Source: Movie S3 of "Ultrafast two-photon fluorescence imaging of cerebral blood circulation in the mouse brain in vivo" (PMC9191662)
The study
The authors add an all-optical line-scanning module (FACED) to a two-photon microscope and use it to film blood flow through a cranial window over the left visual cortex of head-fixed wild-type C57BL/6J mice, awake unless stated otherwise.

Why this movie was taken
It is part of the full-frame imaging of cortical capillaries, here 430 µm below the dura. A dextran-conjugated dye (FITC or Rhodamine B; which one is not stated for this movie) was injected into the blood and labels the plasma, shown bright in greyscale. Red blood cells are unlabelled and appear dark against it. Single panel, field of view 50 × 100 µm. During the recording the field was continuously shifted along the axis of the line of laser foci, probably the short side of the image, to cover 250 × 100 µm in total, so whole-field drift is imposed by the microscope. Illumination along the line of foci is uneven. Acquired at a kilohertz frame rate; the printed clock runs from 0.000 to 3.696 s, about 2 ms per movie frame. No scale bar is mentioned.

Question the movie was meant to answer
What can be seen of vessel shape and blood cell movement in capillaries at this depth as the field is moved across the tissue?

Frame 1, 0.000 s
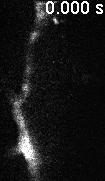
The system is the capillary bed of mouse visual cortex, 430 µm below the dura, probably around layer 4. Here a single layer of endothelium, wrapped by pericytes and astrocyte endfeet, brings blood within micrometres of neurons. Mouse red cells, about 6 µm across, typically fold and pass such vessels in single file, separated by plasma, releasing oxygen as they go. The dextran dye is too large to cross an intact blood-brain barrier, so it fills the plasma and outlines the lumen, while unlabelled red cells exclude it. Filming every 2 ms should let individual cells be followed as the field is moved across the tissue.

At this instant one tortuous capillary runs the length of the field, its lit lumen roughly 4–5 µm wide, which suits single-file passage. It kinks midway and broadens below into a very bright, plasma-rich stretch with a faint side stub, possibly a branch point or a segment turning through the focal plane. The upper limb is beaded, with plasma patches separated by dim stretches; these may be red cells, but uneven illumination or the vessel leaving focus could look the same. The surrounding parenchyma is dark, so no dye leak is evident. One frame cannot reveal flow direction or speed.

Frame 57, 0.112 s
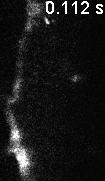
Red cells run quickly through this capillary, from the kink toward its upper end, with plasma between them. A plasma slug lights the kink at 0.008 s, fills the segment just above it at 0.016 s and lies farther up by 0.024 s; others start the same way at 0.040 and 0.056 s. The pattern along the upper limb advances at about 1.2 mm/s, or roughly 10 µm per 8 ms, within the 0.1–3.6 mm/s reported for capillaries of awake mice (PMC6636997). The earlier beading was therefore mostly red cells. The broad lower stretch dims at 0.072 s, refills by 0.096 s and is then crossed by a dim gap beside the stub, but its traffic is too blurred to time.

The vessel and the bright spot beside its upper end shift together by about 4–5 µm, as expected from the moving field. A second spot in the parenchyma brightens gradually, perhaps a vessel seen end-on or a granule reaching better-lit foci. The stub persists, supporting a branch, though no cell is seen entering it.

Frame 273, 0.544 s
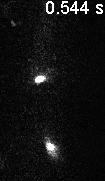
The field now leaves the first capillary and reaches two more, which probably cross the focal plane steeply, so each appears as a short lit section of lumen about 4–5 µm wide. The first capillary slides out of view by about 0.47 s. It and all three compact spots shift together by some 16–18 µm, so this is the moving field, not vessel motion.

Red cells pass through the lower section, which is faint at 0.256 s, almost gone at 0.328 s, bright at 0.400 s, dimmer at 0.472 s and bright again at 0.544 s. Better illumination could brighten it overall, but not reverse it this way. Plasma and gaps slide along it away from the first capillary at about 0.3 mm/s, far slower than the upper limb of that capillary.

The middle section also dips while brightening, and plasma creeps along its short lit length at roughly 0.2–0.3 mm/s, so it is a perfused vessel rather than a granule; the haze above it may be its continuation out of focus. The small spot beside the first capillary only fades steadily, fitting a static autofluorescent granule leaving well-lit foci.

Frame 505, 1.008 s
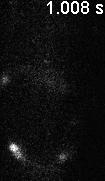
Red cells travel along the lower capillary and into a shallow bend. Dim gaps and plasma slugs slide down its lit limb, away from the side the first capillary occupied, at about 0.25 mm/s. Gaps pass every 30–80 ms, some 20 per second, though one gap may hold more than one cell. This explains why the limb alternates between bright at 0.544, 0.696 and 0.856 s and dim at 0.624 and 0.776 s.

By 1.008 s, a faint curved band links this limb to a new lit spot about 24 µm away. The vessel probably leaves the focal plane and returns there, so the earlier steep crossing was only part of its course; two separate vessels remain possible.

The middle section now shows a faint curved tail, and plasma moves from the lit section out along that tail at about 0.2 mm/s. By 1.000 s the tail arches toward a broad haze, so this vessel probably continues into it. Its overall fading fits movement out of well-lit foci. Both sections shift together by about 17–18 µm, so the vessels themselves are not moving.

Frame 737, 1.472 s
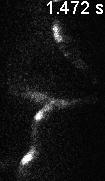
Two streams of blood converge here. The lower bend carries red cells up a short straight segment into a branch point, where a broad, partly out-of-focus left arm also arrives, leaving the thin right arm as the outlet. Dim gaps climb the segment at about 0.3 mm/s, one every 30–75 ms or some 20 per second: the segment is partly filled at 1.320 s, dim by 1.392 s and faint at 1.472 s, when plasma fills the limb just below the junction. Plasma in the left arm also advances toward the junction at about 0.3 mm/s.

A faint arc joins both limbs of the bend at 1.160 and 1.240 s, making one continuous vessel more likely than the two allowed earlier. Another arc joins the middle section to the left arm, and plasma movement can be followed along it, so that vessel is probably the left arm's supply. One vessel overlying another remains possible where the arc is blurred.

Another capillary enters from about 1.2 s and brightens steadily, probably reaching better-lit foci. The limb shifts about 17–20 µm with the field.

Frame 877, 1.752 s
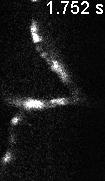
Blood leaving the branch point enters the right arm, which now appears to turn sharply back into the oblique capillary, so the earlier note's "another capillary" is probably the same vessel. By 1.704–1.752 s a faint lit corner links them, likely emerging as it reaches better-lit foci, although a crossing just out of focus remains possible.

Red cells climb the limb into the junction at about 0.3 mm/s, now roughly every 40 ms, and the plasma pattern continues into the right arm, moving away from the junction at about 0.3–0.4 mm/s. A dim gap separates limb from junction at 1.520 s and again at 1.704–1.752 s, when plasma brightens the junction itself, as expected when cells arrive there.

The oblique vessel's upper end behaves differently. It stays bright above a persistently dim neck, and no gap can be followed through either, so plasma there seems nearly stagnant or free of red cells. A fixed narrowing, a stalled cell in the neck or a focal change could each explain this. The vessels shift together by about 10–12 µm with the moving field.

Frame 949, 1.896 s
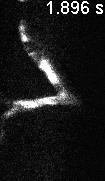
Red cells pass along the right arm toward the bend, and along the oblique capillary toward the same bend, so blood seems to arrive from both sides. Dim gaps and plasma slide along the arm at about 0.3–0.4 mm/s and down the oblique limb at about 0.4–0.5 mm/s. The oblique vessel holds a short bright stretch until 1.848 s, then plasma fills most of its lower part by 1.864–1.896 s.

By 1.896 s lit plasma joins the two through the corner, which weakens the earlier idea of a crossing out of focus, although better-lit foci also help reveal it. From about 1.800 s a faint stub extends beyond the bend. Opposed flows need an exit, so this is probably a third branch rather than the same segment dipping out of focus.

The upper neck remains dim, with its small spot fixed, while plasma below it rearranges. In a stationary recording from the same study that appears to show this network, cells do travel along this upper segment, so a permanent narrowing is unlikely; a brief stall or a slight change of focus fits better. The network shifts together by about 5–6 µm with the moving field.

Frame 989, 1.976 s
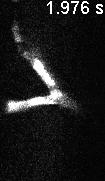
Blood now appears to converge on the bend from both limbs, probably leaving through the faint stub, so the bend is better read as a three-way junction.

In the oblique limb, a dark gap about the size of a red cell moves from mid-limb at 1.920 s toward the bend by 1.952 s. A second gap starts there at 1.952 s and separates limb from bend at 1.976 s. In the arm, the trailing edge of a plasma slug advances toward the bend from 1.896 to 1.936 s, and another slug follows. Both move at roughly 0.3–0.4 mm/s after allowing for about 3 µm of field shift, within the usual capillary range, and the pattern keeps this pace over successive steps, so mismatched cells are unlikely.

Both inflows need an exit. The stub brightens and dims, and is clear at 1.976 s, as expected if plasma and cells alternate there, although it is partly out of focus. The upper neck stays dim, so this interval does not explain how blood enters the oblique limb.

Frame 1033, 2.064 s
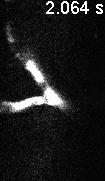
Red cells now enter the oblique limb one at a time and travel to the junction, giving firmer support for the convergence inferred earlier. One red-cell-sized gap sits mid-limb at 1.992 s, lower at 2.008 s and at the junction by 2.016 s, and the plasma closes behind it by 2.032 s. Another makes the first part of this trip from 2.048 to 2.064 s. Each covers about 6–7 µm per 16 ms, roughly 0.4 mm/s, and gaps recur about every 35–55 ms, suggesting some 20–25 cells per second.

The arm also drains toward the junction at about 0.3 mm/s, perhaps slightly more slowly. The junction turns patchy, then refills, and plasma spreads into the stub's base, fitting an exit there.

Plasma slugs repeatedly lengthen from the same point below the dim neck. The limb is therefore fed briskly from there, although no cell can be seen crossing the neck. A blurred band runs beside the neck and meets the limb at this point, so a tributary lying out of focus may supply it while the upper segment stands nearly still; the in-focus vessel itself tilting away is the alternative.

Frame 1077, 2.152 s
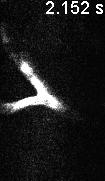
Red cells reach the junction at uneven intervals, so the earlier figure of about 20–25 per second is at best a rough local average. The gap low in the oblique limb at 2.064 s is followed by another, which moves from mid-limb at 2.080 s to just above the junction by 2.096 s. That is about 8 µm in 16 ms, or roughly 0.5 mm/s, a little faster than before. Plasma then fills the limb without a clear break until a new gap appears mid-limb at 2.152 s. Cell spacing therefore changes from about 30 to 70 ms, probably because branches upstream divide cells unequally, a main source of uneven red cell content in models of mouse cortical networks (PMC6750893). In other cortical capillaries, oxygen is higher beside each cell and falls between cells (PMC4775210).

The junction turns patchy at 2.080 s and again at 2.112–2.120 s, just after each gap should arrive, then refills, which supports passage through it. The arm's plasma keeps advancing toward the junction at about 0.3–0.4 mm/s. No single cell can be tracked out through the blurred stub.

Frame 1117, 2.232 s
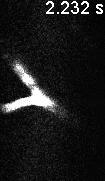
Red cells now pass down the oblique limb in closer succession, so delivery to the junction has roughly doubled while speed has hardly changed. The gap mid-limb at 2.152 s is just above the junction at 2.168 s and at its mouth by 2.176 s, when a second gap is already mid-limb. That one nears the junction by 2.192 s, a third reaches it by 2.216 s, and a fourth follows by 2.232 s. Allowing for about 3 µm of field shift, each moves at roughly 0.4 mm/s. Cells arrive every 16–24 ms, about 8 µm apart, or some 45 per second for this short burst. Unequal splitting of cells at branches upstream probably produces such clusters.

The stub's base turns patchy at 2.168 s and 2.216 s and fills at 2.232 s, as expected if cells leave there. The arm's inner part stays plasma-filled, but the dimming and refilling of its far end still progress toward the junction at about 0.3–0.4 mm/s, so it continues to feed it.

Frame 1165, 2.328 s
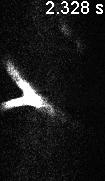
The cluster of red cells finishes passing down the oblique limb, and a longer plasma stretch follows. Narrow gaps still pass until about 2.296 s: one midway along the limb at 2.264 s reaches the junction mouth by 2.280 s, and another follows one step behind, each at roughly 0.4 mm/s. By 2.312 s plasma fills the lower limb unbroken. At 2.328 s the upper limb dims while the plasma below stays bright, probably as the next cells enter, though focus may contribute.

The arm also feeds the junction. A dim stretch at its outer end at 2.264 s lies nearer the junction at 2.280 s, and a similar step follows from 2.296 to 2.312 s; its pattern advances at about 0.35–0.4 mm/s, close to that of the limb. Blood leaves through the stub: light and dim stretches now move outward along it at about 0.6–0.7 mm/s, faster than either inflow, as expected where two streams share one exit.

Another capillary emerges faintly above, its broken plasma still too faint to read flow with confidence.

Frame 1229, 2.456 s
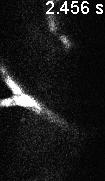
Blood leaves through the stub, which can now be followed as an outlet. Plasma spreads from the junction into its base at 2.328 s, reaches farther along by 2.352 s and fades into its distal part by 2.368 s. The base dims at 2.392 s, probably as red cells enter, then plasma refills it at 2.416 s and advances again by 2.432 s. Taken over the whole interval, the pattern moves outward at about 0.6–0.7 mm/s. Both inflows move at about 0.4 mm/s, so two converging streams speed up as they share one slightly wider channel.

The oblique limb still supplies cells, at roughly 30 per second after the burst: its dim upper stretch at 2.432 s is followed by a narrow gap at the mouth at 2.456 s. The arm's broken plasma still moves toward the junction.

In the newly emerging capillary, plasma segments join and separate as red cells pass from its lower end toward its upper end at about 0.3–0.35 mm/s, so this vessel carries its blood away from the junction's neighbourhood.

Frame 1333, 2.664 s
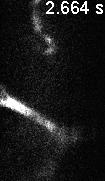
The stub turns out to be a true draining capillary. As better-lit foci probably reach it, it extends some 25–30 µm beyond the junction and by 2.632 s appears to meet two further vessels, a short side arm and a faint limb that had surfaced separately by 2.560 s. The join is dim, so an out-of-focus crossing remains possible.

Red cells break up its plasma and travel away from the first junction at about 0.6 mm/s. Both inflow mouths dim at 2.592 s while a plasma slug fills the channel just past them, then the junction refills at 2.632 s as the middle dims. At 2.664 s a dim stretch separates a long proximal slug from a distal one. The proximal channel looks slightly wider than either inflow, supporting the earlier wider-exit idea, though bright plasma exaggerates width. In the faint limb, the weak pattern appears to move toward the dim join.

In the upper capillary, whose lower end now shows a hook, plasma slugs and gaps move from the hook toward the upper end at about 0.35 mm/s, so the gap recurring near one bend is passing cells, not a block.

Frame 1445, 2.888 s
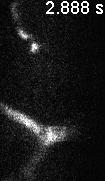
The draining capillary and a second limb now converge at another three-way junction. By 2.736–2.888 s lit plasma links the channel to both the broad side arm and the faint lower limb, so the out-of-focus crossing allowed earlier is less likely, although better-lit foci also help reveal the join. Plasma in the channel moves toward this junction at about 0.6 mm/s, and the fainter pattern in the lower limb also runs toward it, at roughly 0.9 mm/s, a less certain value because the limb is blurred. The broad arm is then left as the outlet, as expected on the way to a venule.

Plasma in the junction is compact at 2.816 s, spreads toward the side arm at 2.848 s and brightens again by 2.888 s. A dim gap often sits just before it, but nearly fills at 2.848 s, favouring passing red cells over a fixed narrowing.

In the upper capillary, plasma slugs enter around the hook, lengthen and move on toward the upper end at about 0.35 mm/s, split by passing red cells. The vessels shift together by about 8–9 µm with the moving field.

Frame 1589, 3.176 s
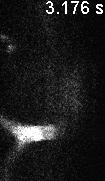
Blood from the channel and the lower limb now enters a side arm that looks like the largest vessel so far, about 7–8 µm across against roughly 5 µm for each of them. Both inflows still move toward the junction, the channel at about 0.6 mm/s, so two limbs join here on the way to a venule rather than the channel dividing. In awake mouse cortex, capillaries on the venous side average about 0.6 mm/s, against 1.9 mm/s near arterioles (PMC6636997). Direction inside the arm itself is inferred, and bright plasma exaggerates width.

Red cells probably cross the arm: plasma forms a compact slug at 2.984 s, turns patchy at 3.032 s, splits around a narrow dim stripe at 3.080 s that nearly closes by 3.128 s, then leaves the distal part dim at 3.176 s. Better-lit foci explain the overall brightening, but not these reversals. The arm's blunt end keeps its place in the tissue, so the vessel probably dives out of focus there. The haze beyond it from 3.128 s may be its continuation or another deep vessel.

In the upper capillary, cells keep moving from the hook toward the upper end before the moving field carries it toward the edge.

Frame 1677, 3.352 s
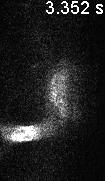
The broad side arm probably turns and joins a larger, deeper-lying vessel, because the haze sharpens into a blurred segment about 30 µm long and by 3.320–3.352 s a faint curved band links the two. Since two inflows converge into the arm, this would be a small collecting venule, though blur widens it and an out-of-focus crossing remains possible.

The field shifts by about 7 µm. The far edge of the arm's bright part and the near side of the deep vessel move with it, so both belong to the tissue, whereas the brightest streak along the deep vessel lags behind and partly marks well-lit foci.

Plasma in the arm is mottled at 3.232 s, solid at 3.264 s and patchy again by 3.352 s, which probably reflects red cells passing without filling the lumen, though noise contributes. This texture tends to shift toward the deep vessel, which supports outflow, but the speed is not reliable because the whole arm also flickers.

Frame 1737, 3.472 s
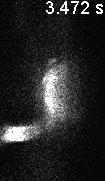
The broad arm probably drains into a wider vessel. The deep vessel brightens into an almost straight streak about 6 µm wide with a haze beside it. Its lower end now bends toward the arm, supporting the join proposed earlier. The haze spans roughly 15–18 µm, so this could be a small venule partly above or below focus, but blur could make a narrower vessel look as wide. The streak probably follows well-lit foci, so it may mark only part of the lumen. A faint tip at its upper end moves with the tissue, perhaps a tributary or a turn out of focus.

In the arm, the far edge of the lit plasma moves with the field, then pulls back by about 2–3 µm at 3.472 s, against well under 1 µm of field shift in that step. Red cells may have entered its distal part, though noise contributes. The deep vessel brightens without distinct gaps, so its flow remains unread.

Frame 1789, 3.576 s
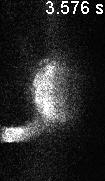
The broad arm appears to meet a vessel much wider than any capillary here. The narrow streak seen earlier is only the well-lit strip of its lumen. Its near wall now bulges toward the arm and shifts about 4–5 µm, roughly with the tip at its upper end and the moving field. The opposite edge of the bright plasma hardly moves, so illumination probably sets that edge.

The lit strip widens from about 7 to 11 µm, and with the haze the outline reaches roughly 20–25 by 30–35 µm. This fits a venule crossing the focal plane obliquely, though blur exaggerates its size. An arteriole would look similar by shape alone; what favours a venule is that capillary streams join one after another on the way to it.

The faint curved link persists. Plasma in the arm extends slightly by 3.488 s, weakly supporting red cell passage. The wide vessel shows no trackable gaps, probably because plasma surrounds cells in a larger, blurred lumen.

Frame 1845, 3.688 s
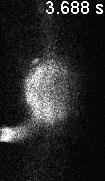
The wide vessel now shows itself as a single rounded lumen of roughly 20–25 by 35 µm. This fits a small venule cut obliquely, although blur enlarges it and an arteriole remains possible. Its near wall shifts about 4 µm with the moving field, and by 3.688 s a brighter rim follows that wall around an interior about a fifth dimmer. The rim travels with the wall, so illumination alone did not make it. In larger vessels red cells gather centrally and leave a plasma-rich layer at the wall, which could produce such a rim, though focus may contribute. In this study's stationary recordings, such a rim is strong in an arteriole and slight in a venule, so it does not help to identify this vessel.

Red cells probably still pass through the arm, because its plasma dims at 3.648 s, then its bright part shortens by about 5 µm by 3.672 s, against only about 1 µm of field shift, and brightens again by 3.688 s.

The supposed upper tip separates into a small spot beside the wall. It may be a crossing capillary or a perivascular cell rather than a tributary.

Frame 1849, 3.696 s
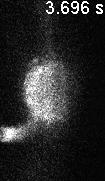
Little changes in these last 8 ms, and the circuit keeps its shape. Plasma in the broad arm remains concentrated near the field edge, but its brightest part lies about 1 µm closer to the wide vessel, opposite to the field shift of under half a micrometre. That direction suits drainage from the arm into a venule, but a single step this small could be noise or red cells rearranging.

The faint curved link still joins arm and wide vessel, supporting a real connection. In the wide vessel, the bright rim along the near wall keeps the same contrast against its interior, so it is a stable feature of the vessel and not a passing slug of plasma. Many red cells probably overlap within this blurred lumen, so none can be followed as in the single-file capillaries. The capillary streams that converge on the arm make a venule the likely identification, though flow in the wide vessel itself is never seen.

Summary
Capillaries in the visual cortex carry dark red cells separated by dye-filled plasma, delivering oxygen in pulses close to neurons. From 0.000 to about 0.2 s, cells in a tortuous capillary ran from its kink toward its upper end at about 1.2 mm/s. The moving field then revealed a tree of converging streams. From about 0.4 to 1.9 s, cells travelled through a bent limb at about 0.25–0.3 mm/s, some 20–25 gaps per second, and joined blood from a left arm at a first junction. The right arm carried this blood at about 0.3–0.4 mm/s to a second junction, where an oblique limb added cells at about 0.4–0.5 mm/s, first about 20–25, then briefly 45, then about 30 per second. Blood left through a draining channel at about 0.6–0.7 mm/s. By 2.74–2.89 s this channel and a lower limb met a broader arm, which by 3.35 s appeared to connect to a much wider vessel, probably a venule. A separate upper capillary carried cells at about 0.35 mm/s. The vessels kept their shape; their shared displacement came from the moving field.

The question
Largely yes. The movie shows vessel shape well: lumens about 4–5 µm wide, kinks and bends (0.000 s), branch points (1.752 and 2.232 s), a broader arm (3.176 s) and a rounded wide vessel (3.696 s). Some joins were dim, and blur and uneven illumination affect apparent width. After allowing for the moving field, red cell direction and approximate speed can be read in the upper limb of the first capillary, the bent limb, the arms of the first junction, the oblique limb, the draining channel and the upper capillary. The lower limb gives direction with a less certain speed. Movement inside the broad arm is only suggested, no cell could be followed in the wide vessel, and a segment above the oblique limb showed no traffic.

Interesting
1. Red cell arrivals in the oblique limb went from about 20–25 to 45 per second near 2.15–2.29 s with little change in speed. Upstream branches may divide cells unevenly, making local oxygen delivery irregular. Confidence is moderate, because the burst is short. Holding the field there for minutes, with an oxygen-sensitive probe, would test it.

2. Three junctions in a row gather blood on the way to the wide vessel. At the second, two inflows of similar speed, about 0.4 mm/s, leave together at 0.6–0.7 mm/s through a slightly wider channel, roughly the balance expected if all blood leaves there. Confidence is high for direction in the limbs and channel, moderate for the balance because widths are blurred, and moderate for the venule. Tracing the wide vessel to the surface and labelling arterial walls would settle its identity.

3. The segment above the oblique limb stayed bright and steady, with a dark neck, while the limb below was fed briskly. Plasma there may have been stalled briefly as an out-of-focus tributary supplied the limb, because a separate recording that appears to show the same network has cells moving through this segment. Confidence is low to moderate, since focus differs. A focal stack and minutes of recording, with labelled leukocytes, would test for a stall.

